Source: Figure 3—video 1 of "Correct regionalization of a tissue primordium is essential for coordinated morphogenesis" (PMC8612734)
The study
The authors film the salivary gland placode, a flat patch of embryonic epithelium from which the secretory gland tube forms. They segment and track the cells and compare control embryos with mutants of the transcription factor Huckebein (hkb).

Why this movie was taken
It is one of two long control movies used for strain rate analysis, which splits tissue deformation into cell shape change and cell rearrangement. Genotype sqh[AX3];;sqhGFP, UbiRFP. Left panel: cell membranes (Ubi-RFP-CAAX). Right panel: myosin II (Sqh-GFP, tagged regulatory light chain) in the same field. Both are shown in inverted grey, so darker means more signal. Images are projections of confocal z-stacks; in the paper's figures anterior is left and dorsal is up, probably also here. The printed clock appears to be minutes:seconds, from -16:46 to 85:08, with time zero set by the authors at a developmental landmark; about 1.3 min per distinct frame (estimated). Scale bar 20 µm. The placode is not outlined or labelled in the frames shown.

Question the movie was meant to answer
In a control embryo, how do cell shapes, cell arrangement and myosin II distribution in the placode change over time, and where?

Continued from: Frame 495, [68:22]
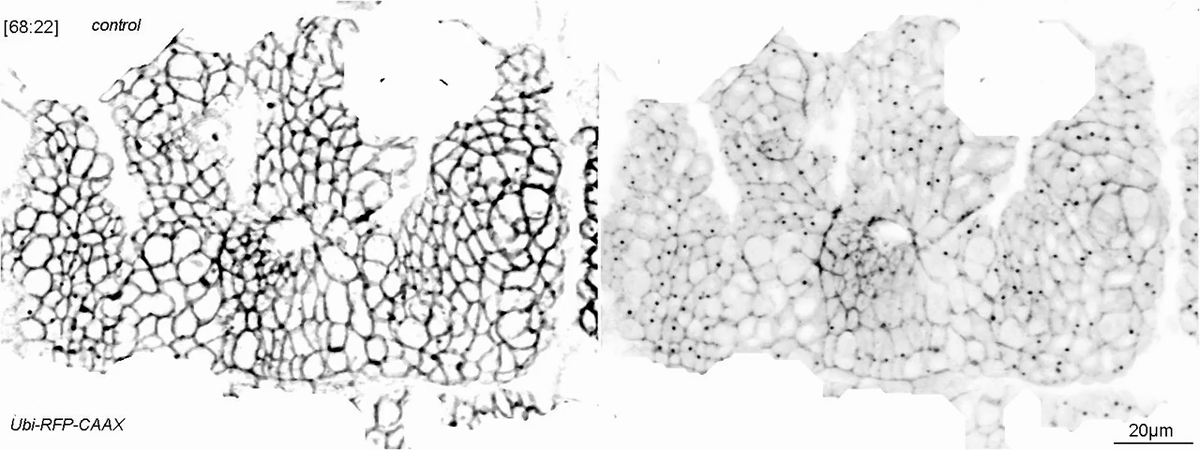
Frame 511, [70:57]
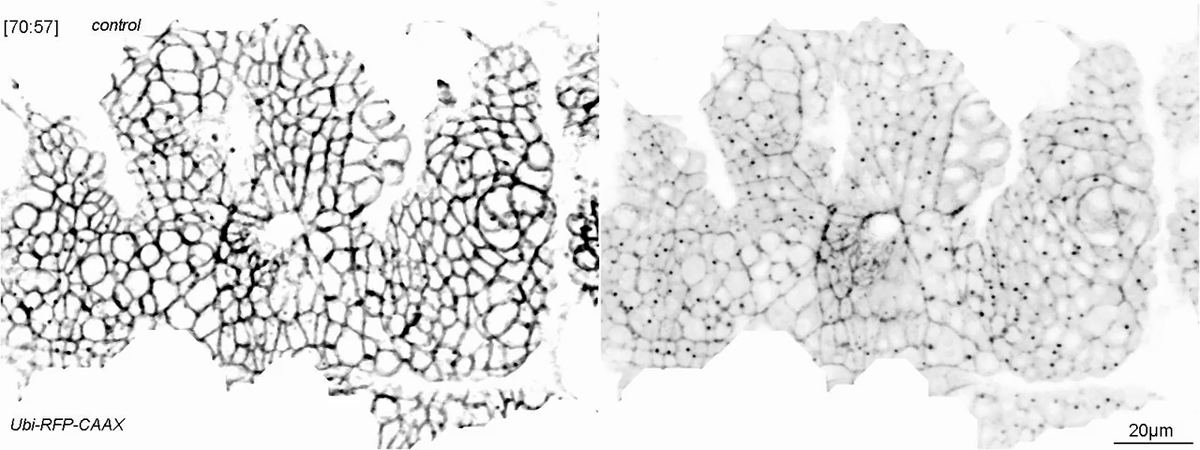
The placode keeps its contractile activity in the small exposed area anterior to the mouth, with tension probably acting along both the anterior margin and the dorsal lip. The mouth changes from a slit of about 11 by 6 µm to a rounder opening of roughly 10 by 9 µm, mostly by 69:39. Its area has therefore not shrunk, so the pause in tightening continues. The dorsal-lip arc lengthens over the rounded mouth by 70:57, and thin strands link it to the dorsal-anterior focus, so the separate arcs may be joining into a contractile rim. Inside the anterior arc, myosin has again become an irregular meshwork of strands, so the clear cell outlines at 68:22 were probably one phase of repeated network remodelling.

Ventral cells remain narrow and aligned with the opening. Those directly beneath it keep diffuse apical myosin, whereas files nearer the midline hold less, so stretching probably dominates in the outer rows but active tension cannot be excluded close to the mouth.

Outside the placode, rounded cells persist anteriorly. In the next segment posteriorly, large cells are enclosed by curved neighbours without strong myosin; division or local folding could explain this arrangement.

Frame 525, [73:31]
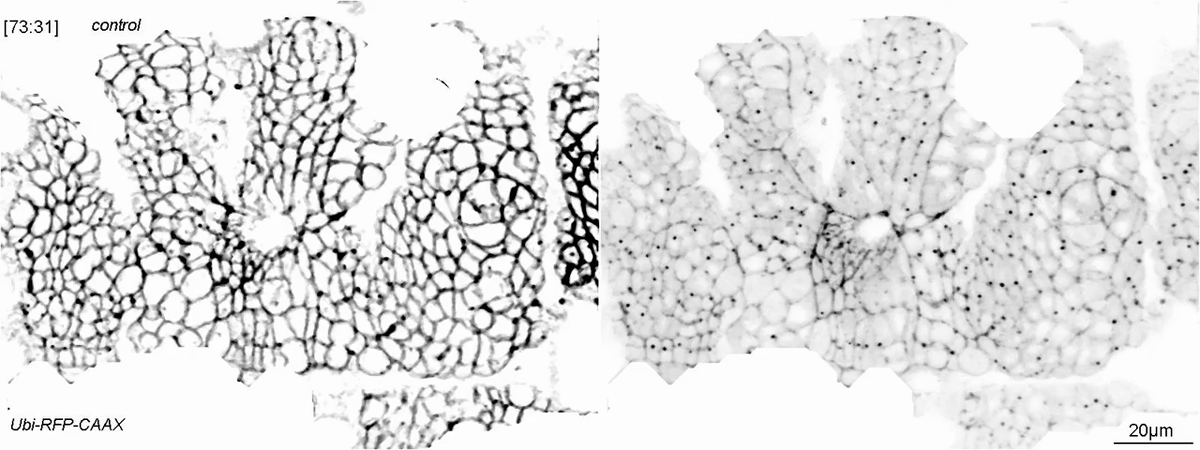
The placode intensifies contraction in the small wedge of exposed cells anterior and ventral to the mouth rather than recruiting new territory. By 73:31 myosin II forms a denser meshwork there, with strands converging toward the opening, so the irregular phase seen at 70:57 has persisted and strengthened. Very small apices also crowd junctional signal together, so its medial share remains uncertain.

Strong myosin lines now frame this wedge along its anterior side and from the dorsal-anterior focus along the dorsal lip, supporting a continuous contractile margin around two sides. The mouth flattens to roughly 10 by 6–7 µm, elongated toward the focus. Uneven pull from this side could cause that, but it resembles earlier fluctuations and is not closure.

Outside the wedge, the ventral files near the midline and the dorsal fan stay aligned with the opening and hold weaker myosin, consistent with stretching. Cells between the wedge and the posterior edge keep diffuse apical myosin without strong strands, so they may still resist or contract weakly. In the next segment, the enclosed cell group persists through the interval, favouring local folding or nested cells over a single division.

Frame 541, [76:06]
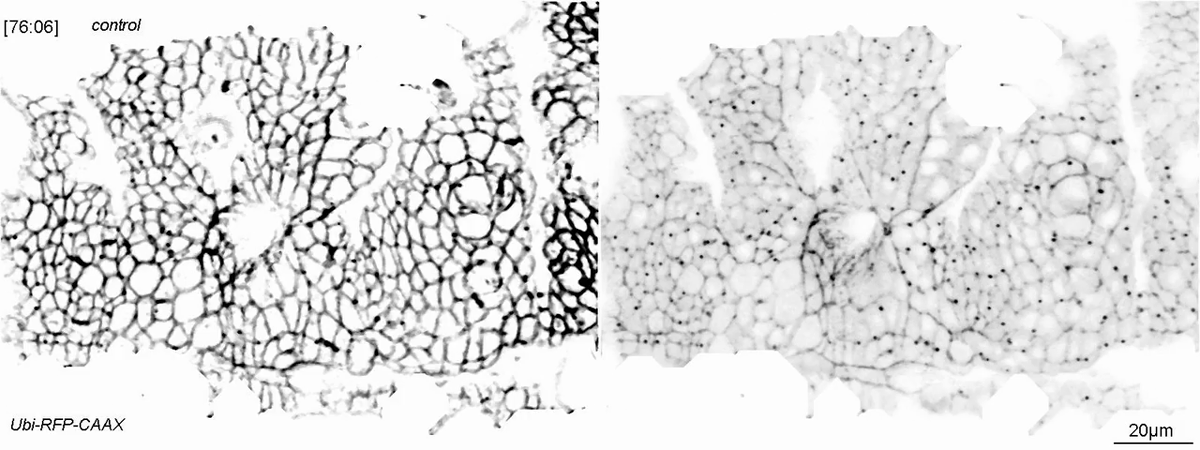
The placode now appears to tip its wedge of constricted cells into the pit. The small apices that crowded the anterior and ventral lip at 73:31 largely drop out of the membrane layer by 76:06, so the membrane-free area grows to roughly 15 by 13 µm. Myosin II strands still cross part of that area and aim at a smaller central hole, so this is probably a sloping funnel wall more than a wider opening. Mouth sizes I read from lost membrane signal may therefore partly reflect how steeply the lip slopes.

The dense myosin meshwork thins into these strands, while a smooth curved line sharpens around the anterior side by 74:49 and persists. The supracellular cable may now be acting as the rim over which cells bend. Ventral cells fan toward the opening; those closest to it keep diffuse apical myosin, while files nearer the midline stay myosin-poor.

Posterior to the mouth, a straight myosin-lined edge still runs to the segmental groove, supporting tension between the two folds. The nested cells in the next segment persist.

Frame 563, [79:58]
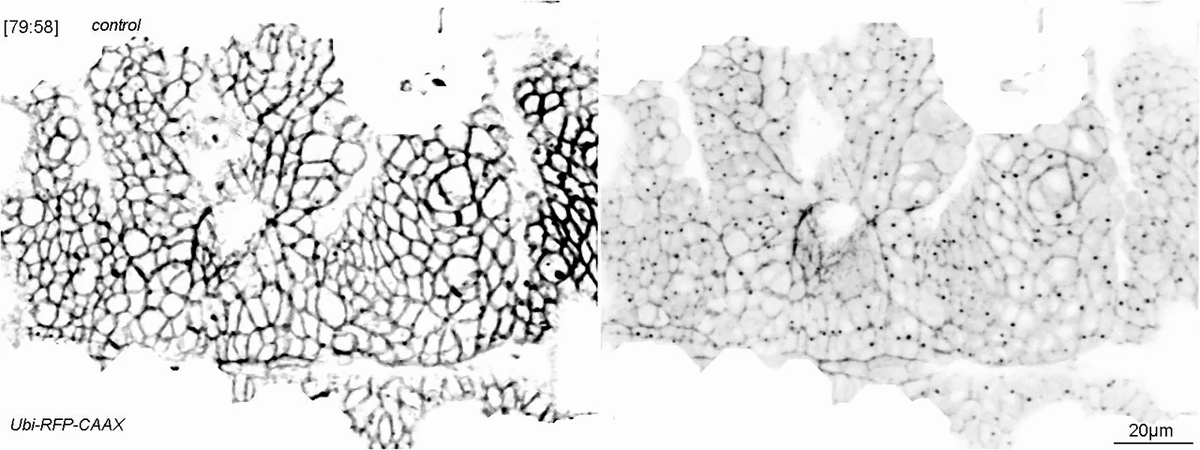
The placode keeps its contractile machinery on the anterior and ventral lip, while the mouth stays open. Myosin II along the anterior arc thickens by 78:41 and stays strong to 79:58, with strands slanting from it toward the opening. The arc's ventral continuation is less distinct, so tension is probably concentrating in the part nearest the pit, consistent with a rim over which cells bend. The central hole, about 8 µm across in the myosin layer, widens slightly rather than closing, and entry of cells is still inferred. The outer ventral files and the dorsal fan remain narrow, aligned with the opening and low in myosin, as expected if they are mainly stretched, whereas cells just ventral to the mouth keep diffuse apical myosin.

In the next segment, one of the nested cells clearly divides: it is oval at 76:06, pinched in the middle at 77:24, and two smaller cells by 78:41, separated by a thick contact at 79:58. Division therefore contributes to that group, which I had attributed mainly to folding or nesting. It also confirms that tissue outside the placode is still proliferating.

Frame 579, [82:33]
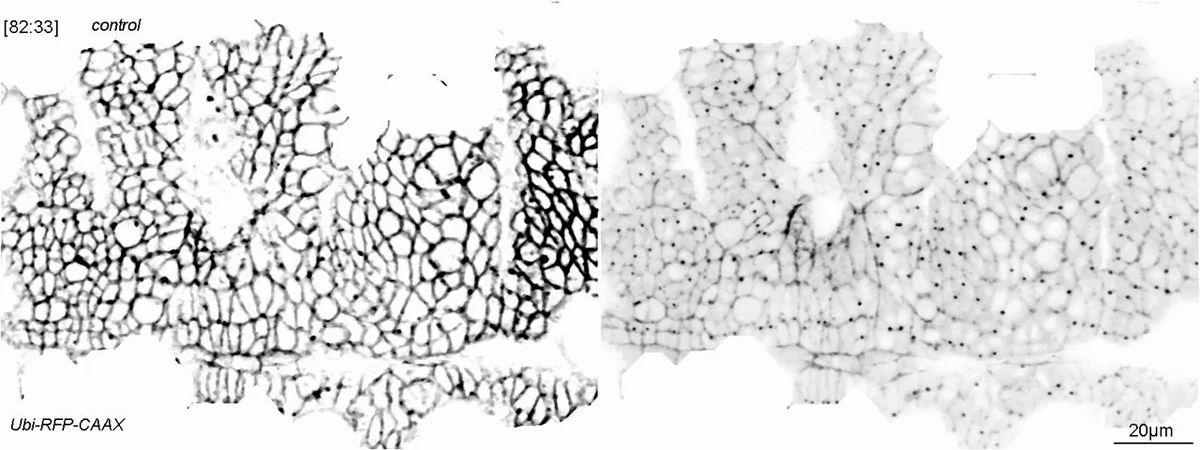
The placode keeps its pit open, and the dorsal lip now appears to bend below the surface. Membrane signal between the mouth and the dorsal groove is lost by 82:33, so the two gaps join in that layer. Faint cells with myosin II still bridge them, which means the tissue has probably sunk rather than opened or torn. The mouth becomes somewhat elongated dorsoventrally, about 8–9 by 11–12 µm, with a ventral taper; closure has not progressed.

Myosin II stays strongest along the anterior arc, now a shorter thick segment, and strands run ventrally from the lip. Beyond them, cells form regular dorsoventral files reaching toward the midline, with weaker myosin, supporting stretch toward the pit, perhaps with unseen cell exchange.

The groove behind the placode narrows ventrally, so its shape is still fluctuating. In the next segment, an angular cell beside the recent division rounds up by 82:33, probably entering mitosis.

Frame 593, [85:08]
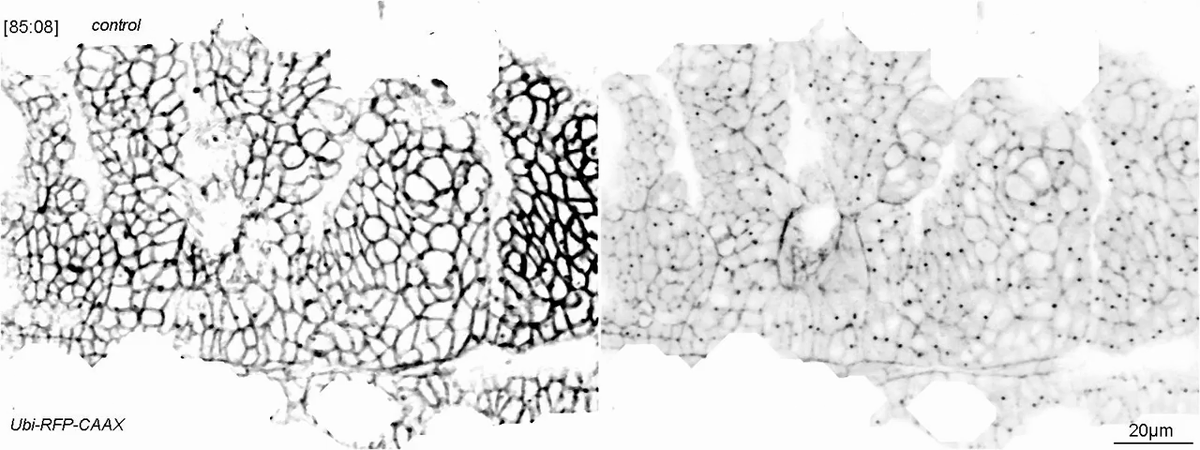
The placode ends the movie still invaginating, with contraction confined to the small group of cells on the anterior-ventral lip. Myosin II thickens into a longer anterior cable that, by 85:08, curves under the myosin-rich meshwork to meet its ventral edge. Together with a straight dorsoventral line descending from the mouth's posterior corner, it frames the exposed wedge, suggesting that boundary tension holds the rim while cells inside shrink and bend inward. The mouth is roughly 10 µm across and has not closed; cell entry remains inferred.

Membranes and myosin strands reappear between the mouth and dorsal groove from 83:51. This confirms that the tissue there was intact, and the dip in my last note was probably shallow and fluctuating.

Ventral files stay low in myosin. In the next segment, the round cell beside the recent division appears pinched by 85:08, probably in cytokinesis, while rounded cells also cluster behind the dorsal lip. Proliferation outside the placode thus continues alongside its folding.

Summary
The salivary gland placode turns a flat epithelium into a pit by constricting apices locally with myosin II while junctional myosin lines place its margin under probable tension. At -16:46 its cells form an unfolded mesh with mainly junctional myosin. From about -6:27 to 02:34, myosin gathers near the dorsal-posterior corner, and an opening rounds up there by 05:09–12:54. Small, myosin-rich apices then persist along its anterior lip (30:57), while ventral cells stay larger until about 50:18, when their myosin also rises.

The exposed field, framed by a fluctuating myosin line, shrinks from roughly 35 µm across (47:43) to about 20 µm (85:08). The mouth enlarges until about 41:16, tightens steadily to 64:30, pauses, and widens again after 74:49 without closing. Epidermis around the placode divides throughout, including a group along the dorsal lip between about 27:05 and 45:09. The most economical reading is that cells constrict, bend over the anterior lip and enter, and the pull stretches neighbours into files. Entry and cell exchange were not followed directly.

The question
The movie answers this partly. Apical constriction and myosin II enrichment clearly begin near the dorsal-posterior corner (02:34), extend anteriorly (12:54–30:57), involve ventral cells later (50:18–64:30), and end with the densest myosin in a small anterior-ventral wedge (73:31–85:08). Myosin shifts from weak junctional signal to dense meshworks beside the pit, plus supracellular lines at the margin. Cells just ventral to the mouth also keep diffuse apical myosin late on. Medial and junctional shares are hard to separate in tiny apices.

Cell arrangement is less clear. Cells become elongated toward the pit (55:28, 73:31), but frames about 1.3 min apart, unaided by tracking, do not separate stretch from neighbour exchange. Tracked embryos show both constriction near the pit and exchange farther away at early stages [PMC6089598]. The placode edge is inferred, and cells inside the pit are unseen.

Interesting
1. The mouth does not simply grow or close. Its membrane-free area falls from about 160 µm² at 45:09 to 50–60 µm² by 64:30–73:31, then returns to about 90–110 µm² as the lip tips inward. Rim contraction might outpace inflow first, with inward bending opening a funnel later. I am fairly sure of the pattern but not of the cause, since lip slope affects apparent size. Tracking cells in depth would test it; cutting the cable may not, because it repairs quickly [PMC3562440].

2. Ventral files and the dorsal fan both align with the pit, but differ in origin and myosin. The dorsal fan forms after cells there divide and holds little myosin, so it is probably stretched epidermis. Cells just ventral to the mouth keep about twice the diffuse myosin of epidermis behind the placode and may still be contractile, though signal from deeper layers could contribute; outer files may be duct precursors or epidermis. Confidence is moderate for alignment, low for identity. A secretory-fate marker and recoil after ablation beside the pit would test this.

3. Divisions reach the placode border: two cells just dorsal to it are pinched by 12:54, the dorsal-lip group divides by 45:09, and another division is clear in the next segment at 76:06–79:58. Division might let surrounding epidermis yield and replace internalised surface. The divisions are fairly certain, their mechanical role speculative. Blocking mitosis (*string* mutants or acute inhibition) while measuring pit growth and surrounding strain would test it.

